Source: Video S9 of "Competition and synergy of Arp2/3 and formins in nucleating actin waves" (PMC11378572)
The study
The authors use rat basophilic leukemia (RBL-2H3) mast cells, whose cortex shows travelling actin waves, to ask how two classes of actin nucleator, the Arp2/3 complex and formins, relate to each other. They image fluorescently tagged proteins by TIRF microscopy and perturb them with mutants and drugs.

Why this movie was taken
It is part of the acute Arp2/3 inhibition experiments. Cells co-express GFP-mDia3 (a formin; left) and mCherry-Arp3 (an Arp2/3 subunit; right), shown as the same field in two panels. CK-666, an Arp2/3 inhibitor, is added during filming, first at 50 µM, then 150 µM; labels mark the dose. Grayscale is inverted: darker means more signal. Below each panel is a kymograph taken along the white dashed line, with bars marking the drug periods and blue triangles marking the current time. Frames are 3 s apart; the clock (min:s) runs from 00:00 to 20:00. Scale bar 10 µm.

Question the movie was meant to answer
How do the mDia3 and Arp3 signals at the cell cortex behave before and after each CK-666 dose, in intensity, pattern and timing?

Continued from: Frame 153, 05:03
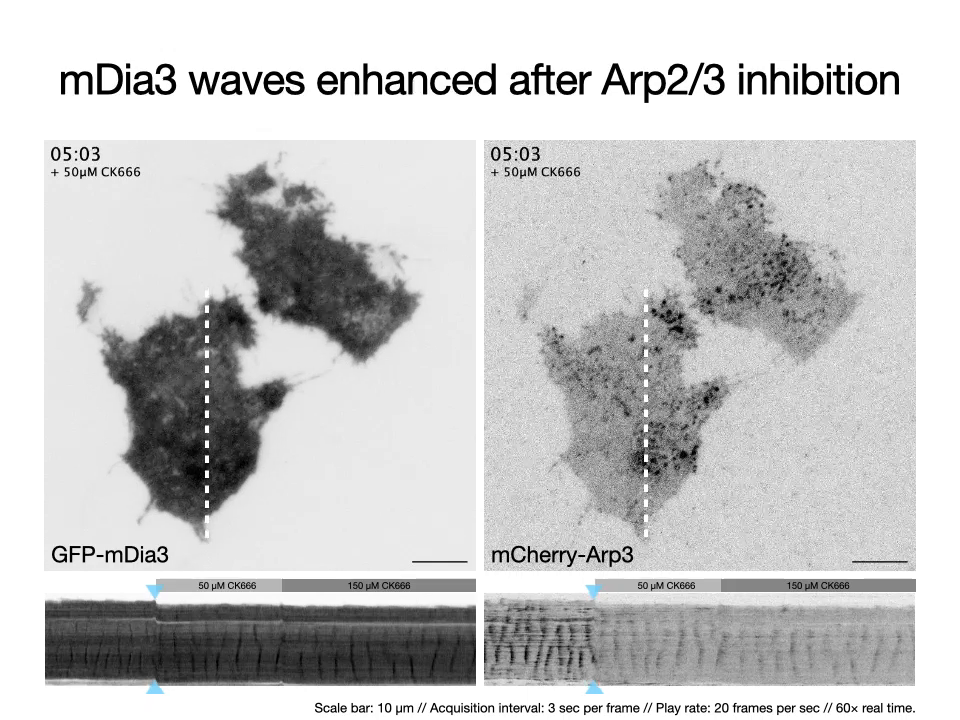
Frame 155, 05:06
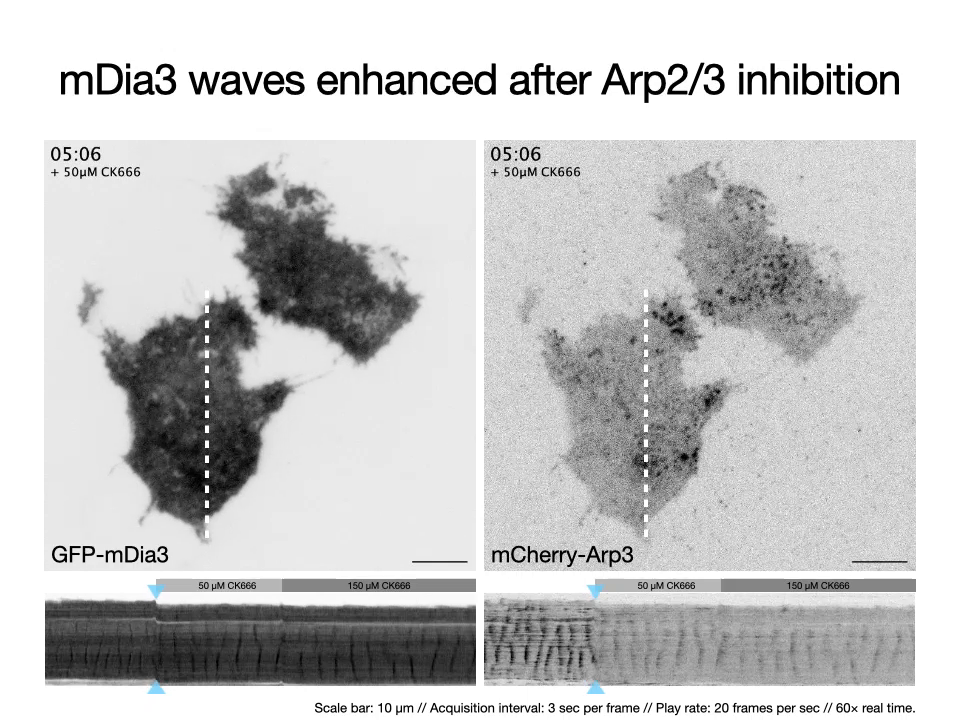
Arp2/3 recruitment is falling in both cells within seconds of CK-666 arriving, while mDia3 stays at the cortex. In the lined cell, the lower-centre Arp3 field thins from a dense cluster to fewer, fainter puncta, and the neighbour's central field and the neighbour-facing lobe's cluster also weaken.

The drug may be stopping new branching while existing branches turn over, which would spare the oldest patches briefly. Untreated fields also dispersed this fast, so a 3 s loss alone does not prove inhibition. Dimming in the lobe, where Arp3 had outlasted many waves, is more suggestive, and the kymograph's Arp3 bands and steady streaks weaken sharply at the drug boundary.

mDia3 remains enriched in the lined cell's lower cortex and extends across the line toward the opposite flank, where Arp3 is sparse. Its retention there probably does not require dense branched actin at that moment, but one wave cannot yet show whether inhibition strengthens formin recruitment.

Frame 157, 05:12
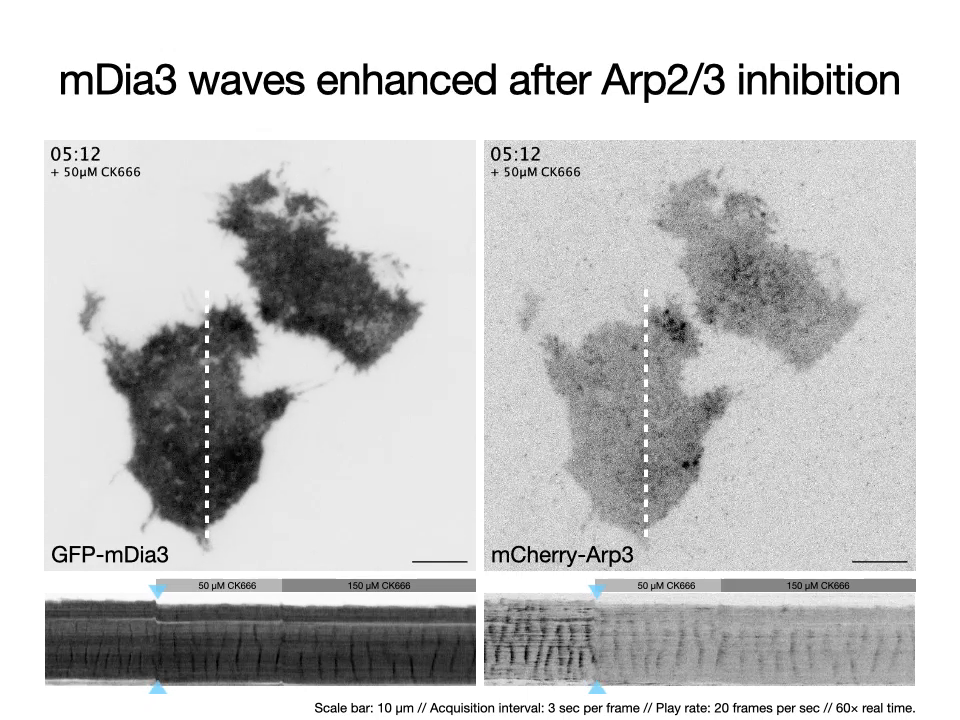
CK-666 is dismantling the dense Arp2/3 puncta in both cells, although it has not yet cleared the complex from the cortex. By 05:12 puncta contrast has fallen to about 60% of its 05:03 level in both the lined cell's body and the neighbour, whereas the average Arp3 signal hardly changes, and a diffuse Arp3 haze remains where the neighbour's central field was. Arp2/3 probably still reaches the membrane but no longer builds compact branched assemblies. Untreated waves usually died in one region as another fired, so this shared loss is better evidence of CK-666 than the earlier 3 s dimming. The field shifts by about 1 µm at drug addition, but mDia3 stays just as sharply textured, so a focus change is unlikely to explain it.

Two compact Arp3 puncta survive on the lower flank, along with a cluster in the neighbour-facing lobe. That cluster has dimmed by about a quarter, so the drug probably reaches it too, yet it is now the most persistent Arp3 site. Its branches may be older or more stable, since CK-666 mainly blocks new ones.

mDia3 stays enriched through the lower cortex, especially the flank below the side protrusion, where Arp3 puncta are mostly gone. Formin retention there evidently outlasts dense Arp2/3, though a renewed formin wave is not yet shown.

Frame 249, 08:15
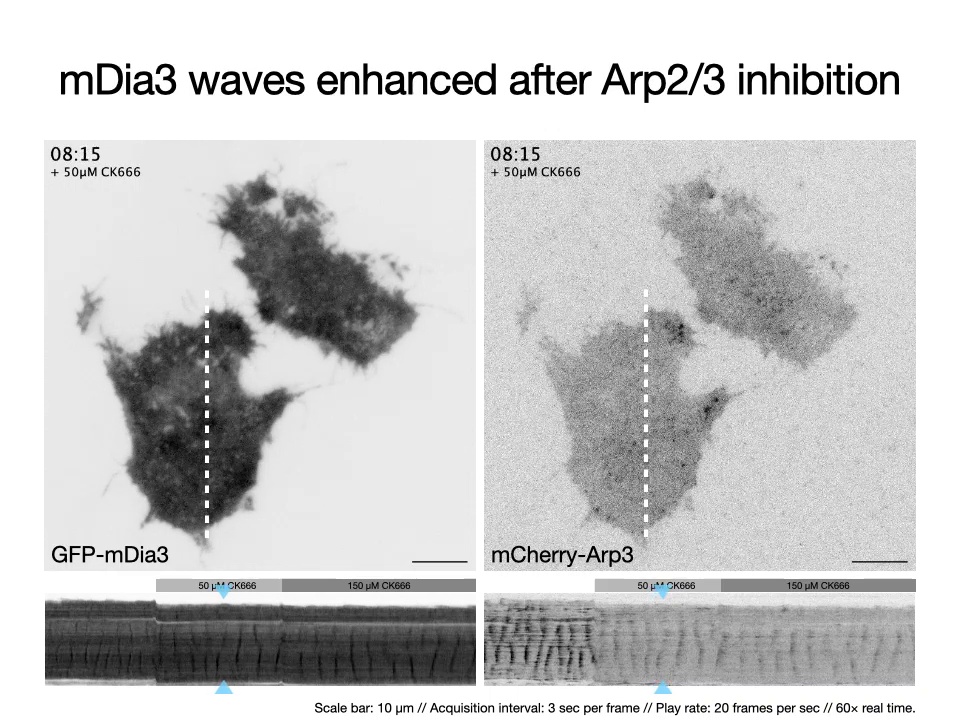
The lined cell's cortex keeps cycling through three minutes of 50 µM CK-666, but its waves are now carried more visibly by mDia3 than by Arp2/3. Renewed formin waves, missing at 05:12, begin within half a minute. mDia3 enrichment reaches the flank opposite the side protrusion by 05:40, lies in the lower cortex at 06:15, below the protrusion at 06:42, on the opposite mid-flank at 07:06, below the protrusion again at 07:12, across mid-cell at 07:42 and near the line by 08:15. The neighbour forms a transient central mDia3 patch at 07:12.

The formin evidently does not need dense branched networks to be recruited, so an upstream Rho-family rhythm probably persists. In the kymograph, mDia3 bands under the drug are more distinct and farther apart than before, fitting release from competition for actin or shared activators, though the frames cannot tell which.

Arp3 no longer builds dense punctate fields, but it still follows the waves: after the neighbour's mDia3 patch at 07:12, a faint diffuse Arp3 field appears there within about 6 s. Inhibition is thus incomplete, or recruitment survives without productive branching. The neighbour-facing lobe keeps a weakened cluster, while the side protrusion's signal fluctuates and the flank puncta of 05:12 have gone.

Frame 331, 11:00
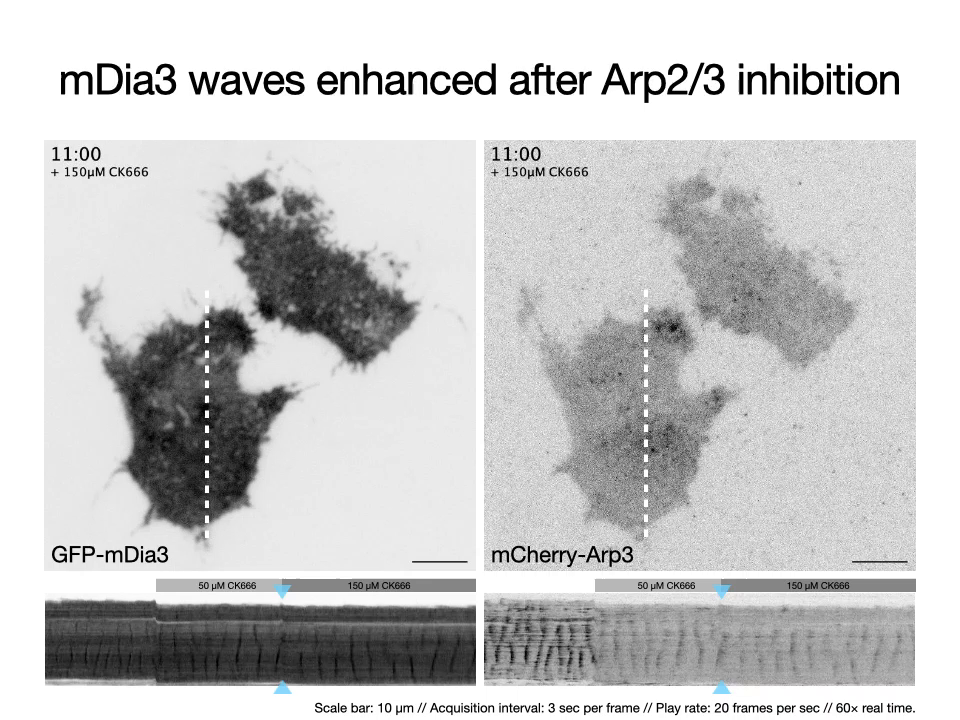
Under 50 µM CK-666, the cortex keeps firing waves that recruit both nucleators in order, with mDia3 first in broad patches and bands and Arp2/3 following as faint, diffuse fields with sparse puncta. At 09:09 the neighbour's central mDia3 patch coincides with a small group of Arp3 puncta. At 09:36 a strong mDia3 patch fills the lined cell's upper flank opposite the side protrusion, and Arp3 peaks there 3–6 s later. At 10:00 mDia3 forms a band from the lower cortex to the flank below the side protrusion; by 10:06 Arp3 lies mid-to-lower cell, on cortex the mDia3 has just left. The separation at that moment is therefore a delay along one path. It fits a common upstream signal, with Arp2/3 still recruited, perhaps with less productive branching.

The neighbour-facing lobe partly rebuilds its Arp3 cluster by 09:36–10:00, but not to its strength before drug.

The 150 µM dose is added at 10:54. At 11:00 the lined cell has a modest Arp3 field near the line, where an mDia3 pulse has just passed, so it is probably the trailing part of a wave begun before the higher dose acts. The mDia3 texture sharpens abruptly in both cells, probably from a focus shift at drug addition, so I would not read it as new recruitment.

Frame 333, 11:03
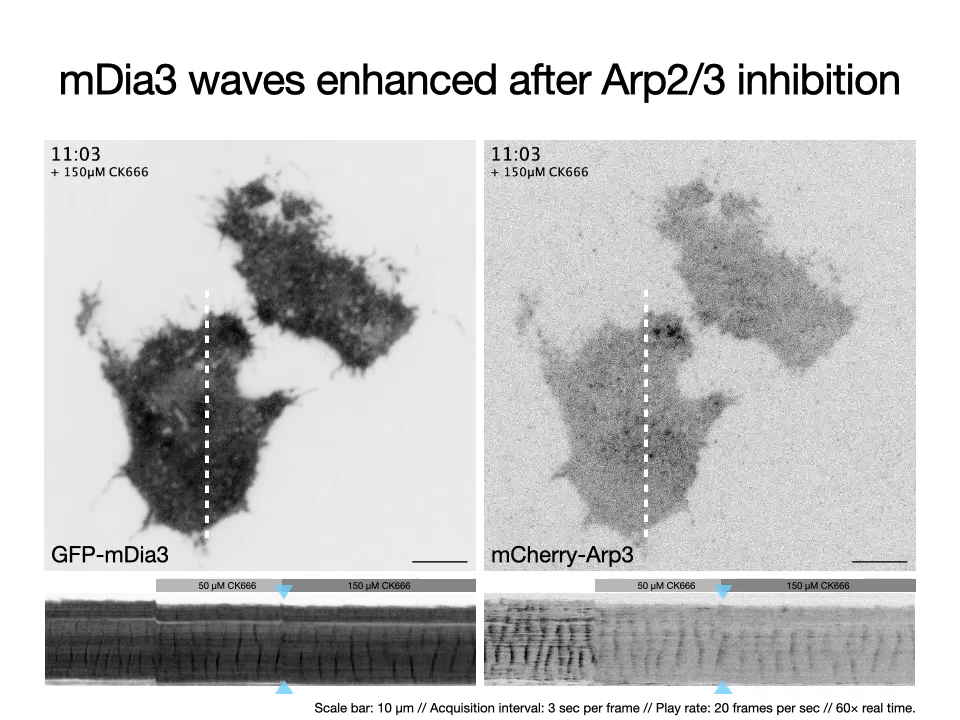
The lined cell's modest Arp2/3 field is moving on rather than collapsing, seconds after the 150 µM dose. Its Arp3 falls by about a third near the line within 3 s while the signal spreads toward mid-cell, so the cell as a whole has not lost Arp3. A travelling wave that leaves one patch as it enters the next explains this better than stronger inhibition, since CK-666 may still be entering. The neighbour-facing lobe keeps its compact Arp3 puncta, so the higher dose has not yet dismantled the most persistent site; its branches may be long-lived or partly resistant.

mDia3 is slightly denser on the lined cell's mid-flank opposite the side protrusion and in mid-cell, ahead of the Arp3 field. This fits the formin leading the same wave, though the change is small. The sharper mDia3 texture persists in both cells, as a lasting focus shift would produce, so a dose effect needs another full cycle.

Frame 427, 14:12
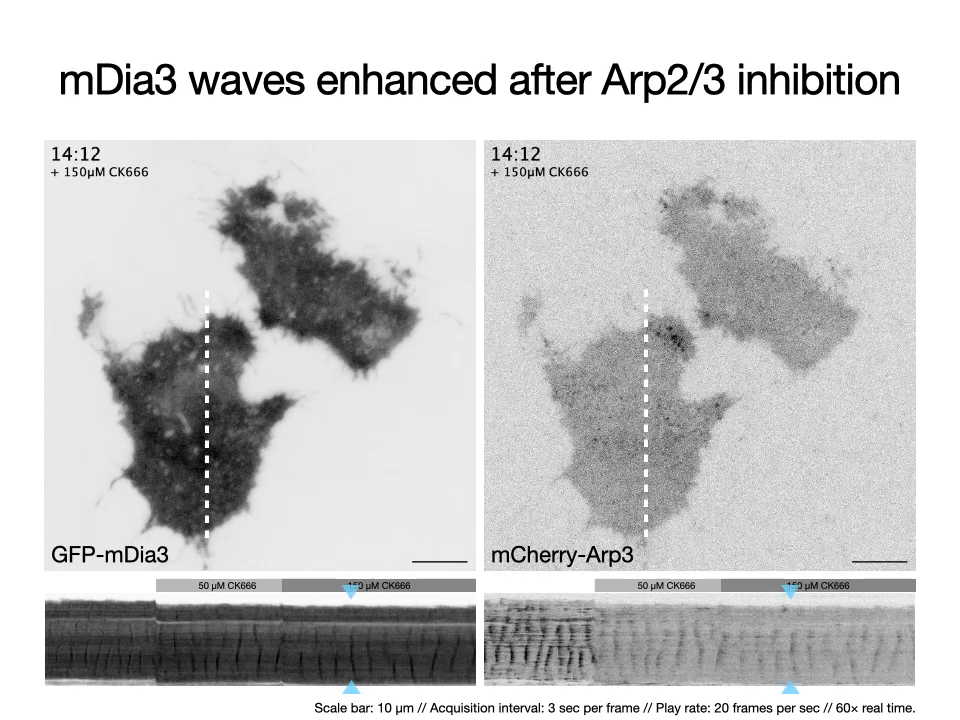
The lined cell's cortex remains excitable through three minutes of 150 µM CK-666, so the formin rhythm survives stronger Arp2/3 inhibition. mDia3 gathers on the upper flank opposite the side protrusion at 11:36, in a compact lower-middle patch beside the line at 12:39, and across the lower-middle cortex at 14:12. Between these pulses its distribution is more even, so recruitment is transient. In the kymograph, mDia3 bands stay distinct but are more widely spaced than before drug, at roughly 50 s instead of 35 s. Branched actin may normally help the cortex reset quickly.

Arp3 forms sparse puncta within faint, diffuse fields that trail the formin. In the neighbour, mDia3 rises centrally at 12:00–12:03 and Arp3 peaks there at 12:06. At 12:39 the lined cell's Arp3 lies on the upper flank, away from the dense mDia3 beside the line, but that flank had its own mDia3 peak about 3 s earlier, and by 12:48 Arp3 appears beside the line in turn. These are two phases of one upstream signal, with mDia3 first. The neighbour-facing lobe keeps its Arp3 cluster, so even this dose leaves a resistant or long-lived pool.

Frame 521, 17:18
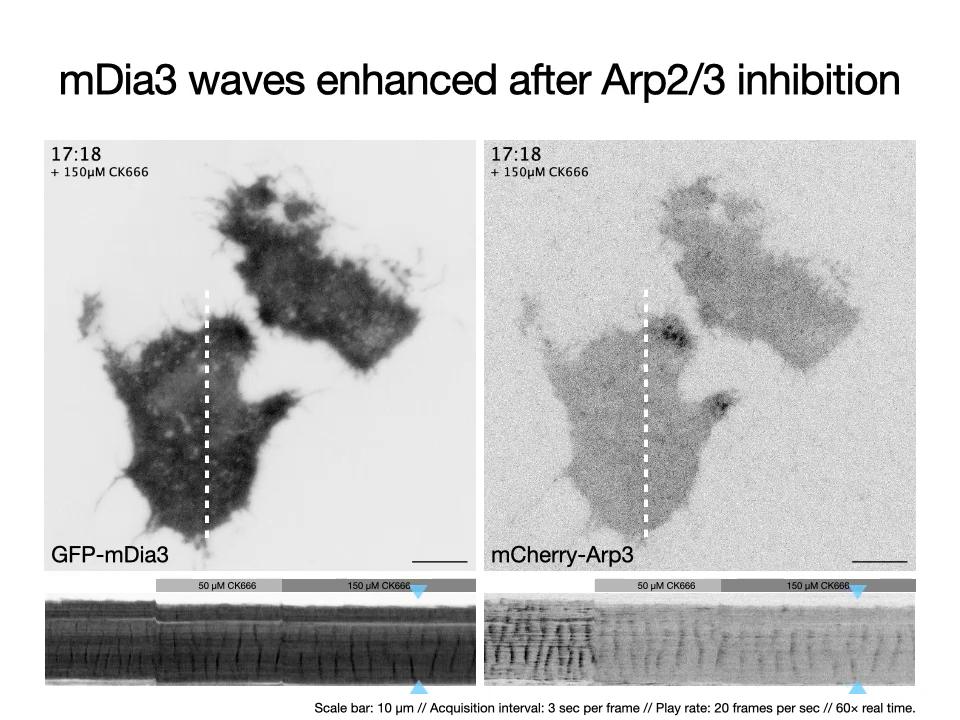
The lined cell's formin rhythm continues through six minutes of 150 µM CK-666, while its densest Arp3 clusters are confined to two protrusive sites. mDia3 enrichment appears on the upper flank opposite the side protrusion at 14:42 and 15:42, in the lower cortex at 15:12 and 16:15, and below the side protrusion by 16:48, before becoming more even by 17:18. The neighbour forms a central mDia3 patch at 15:12. Their return shows that cortex recovers between pulses without dense branched actin.

In the wave-active cortex Arp3 still arrives, as faint diffuse fields with few puncta: below the side protrusion at about 15:03, just after mDia3 gathered there at 15:00, and in the lower cortex at 16:15. Compact clusters persist only in the neighbour-facing lobe and, fluctuating, in the side protrusion, which becomes dense by 17:18. That late build-up weakens my long-lived-branch explanation: Arp3 can still be newly recruited, probably where local activators are strongest, although recruitment does not prove branching. mDia3 is also enriched at both sites, so the two nucleators do not exclude each other there.

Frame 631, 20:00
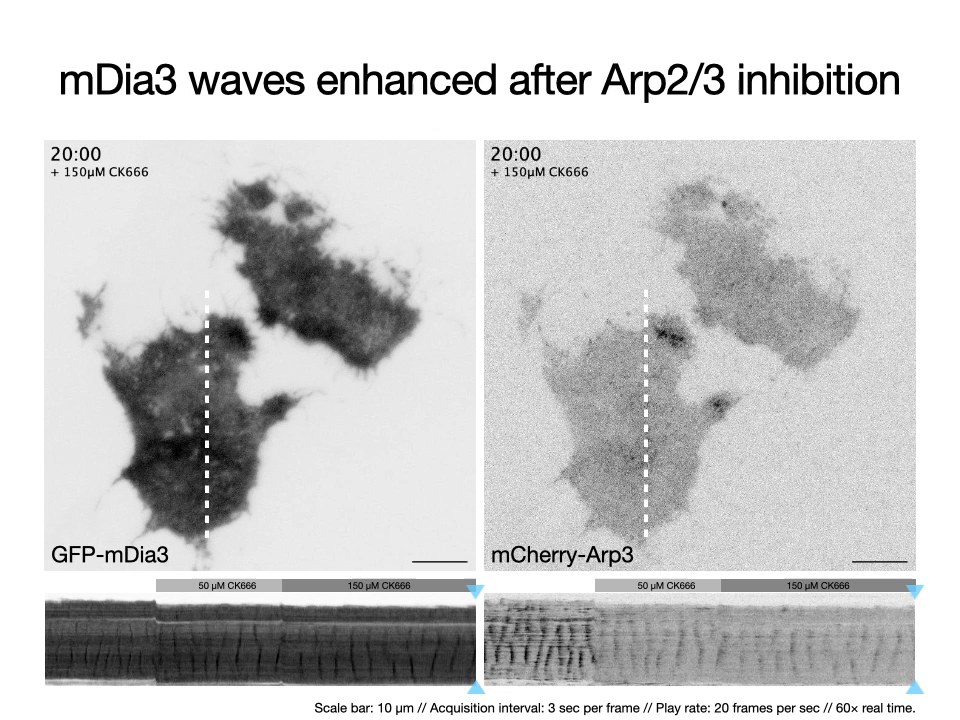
The lined cell ends nine minutes of 150 µM CK-666 still firing strong formin waves, so the excitable cortex does not need dense Arp2/3 fields. One can be followed across the cell: mDia3 gathers in the lower cortex at 18:00, forms a band across the cell by 18:06, spreads to the flank below the side protrusion by 18:18, passes mid-cell by 18:27 and reaches the opposite flank by 18:30. Further pulses lie near the line at mid-cell and below the protrusion at 19:12, at the lower tip by 19:42, and in a broad lower-middle band by 20:00.

Faint Arp3 trails the same route about 5 s behind, so at any instant its sparse puncta lie mostly off the densest mDia3, as at 19:12. The nucleators probably respond to successive phases of one upstream wave, formin first.

Arp3 stays clustered in the neighbour-facing lobe but weakens in the side protrusion by 18:30 and returns, so recruitment there remains dynamic.

Across the completed kymograph, mDia3 bands become stronger and more widely spaced under drug, while Arp3 bands weaken but persist. Branched actin thus probably restrains formin recruitment and speeds the rhythm, through competition for actin or altered upstream feedback; the movie cannot separate these.

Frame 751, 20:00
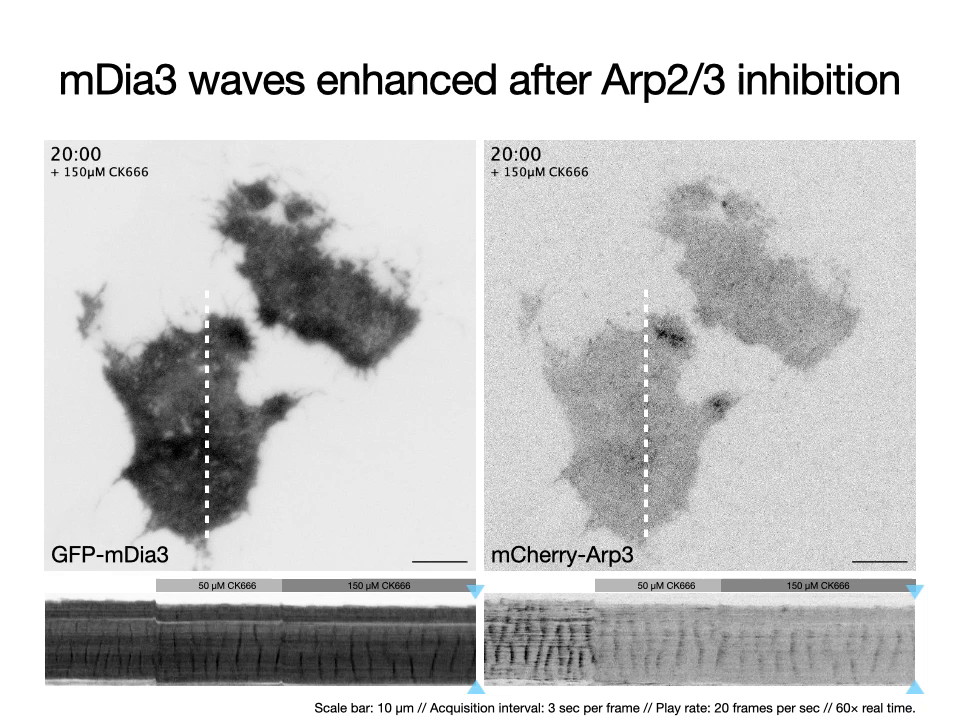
The cells do not change here: the movie holds its last frame, with the clock fixed at 20:00, so no biological time passes. The stillness does not mean the waves have stopped. The lined cell is caught in mid-pulse, with mDia3 banded across its lower-middle cortex, a few faint Arp3 puncta nearby, and Arp3 clustered in the neighbour-facing lobe and side protrusion.

The finished kymograph qualifies my closing inference. Arp3's bands weaken abruptly at the first CK-666 boundary, which fits acute inhibition better than gradual bleaching. mDia3's overall level and the cell's position along the line also step at drug additions, so part of its apparent strengthening could be optical. The repeated contrast of its bands against the surrounding cortex is better evidence of enhanced formin waves. Without a washout, the movie cannot show whether restoring branching would reverse this.

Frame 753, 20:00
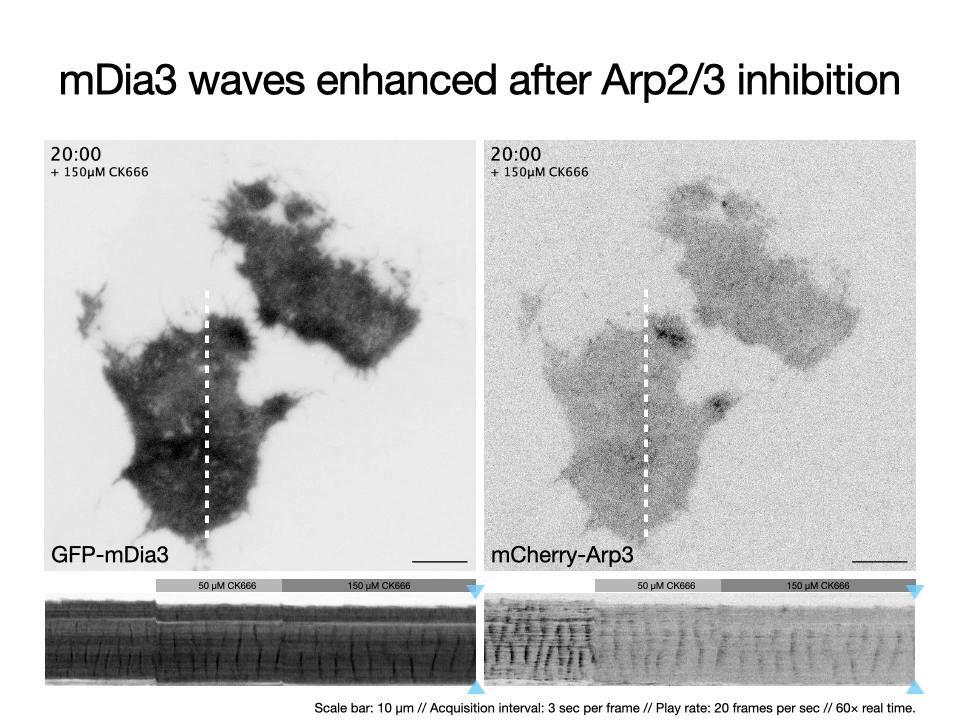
The cells show no new behaviour, because the movie is still holding its last frame at 20:00. The lined cell's mDia3 band and the Arp3 clusters in the neighbour-facing lobe and side protrusion are unchanged, which says nothing about whether those sites are stable.

In the completed kymograph, the main loss of Arp3 band strength comes at 50 µM CK-666, and tripling the dose does not abolish the faint bands that remain. Some wave-linked Arp2/3 recruitment therefore survives the higher dose. Probably upstream activators still bring the complex to the membrane while CK-666 limits its conversion into branches, although incomplete inhibition would look the same. Without an actin marker, the movie cannot tell whether this residual Arp3 still builds branched filaments.

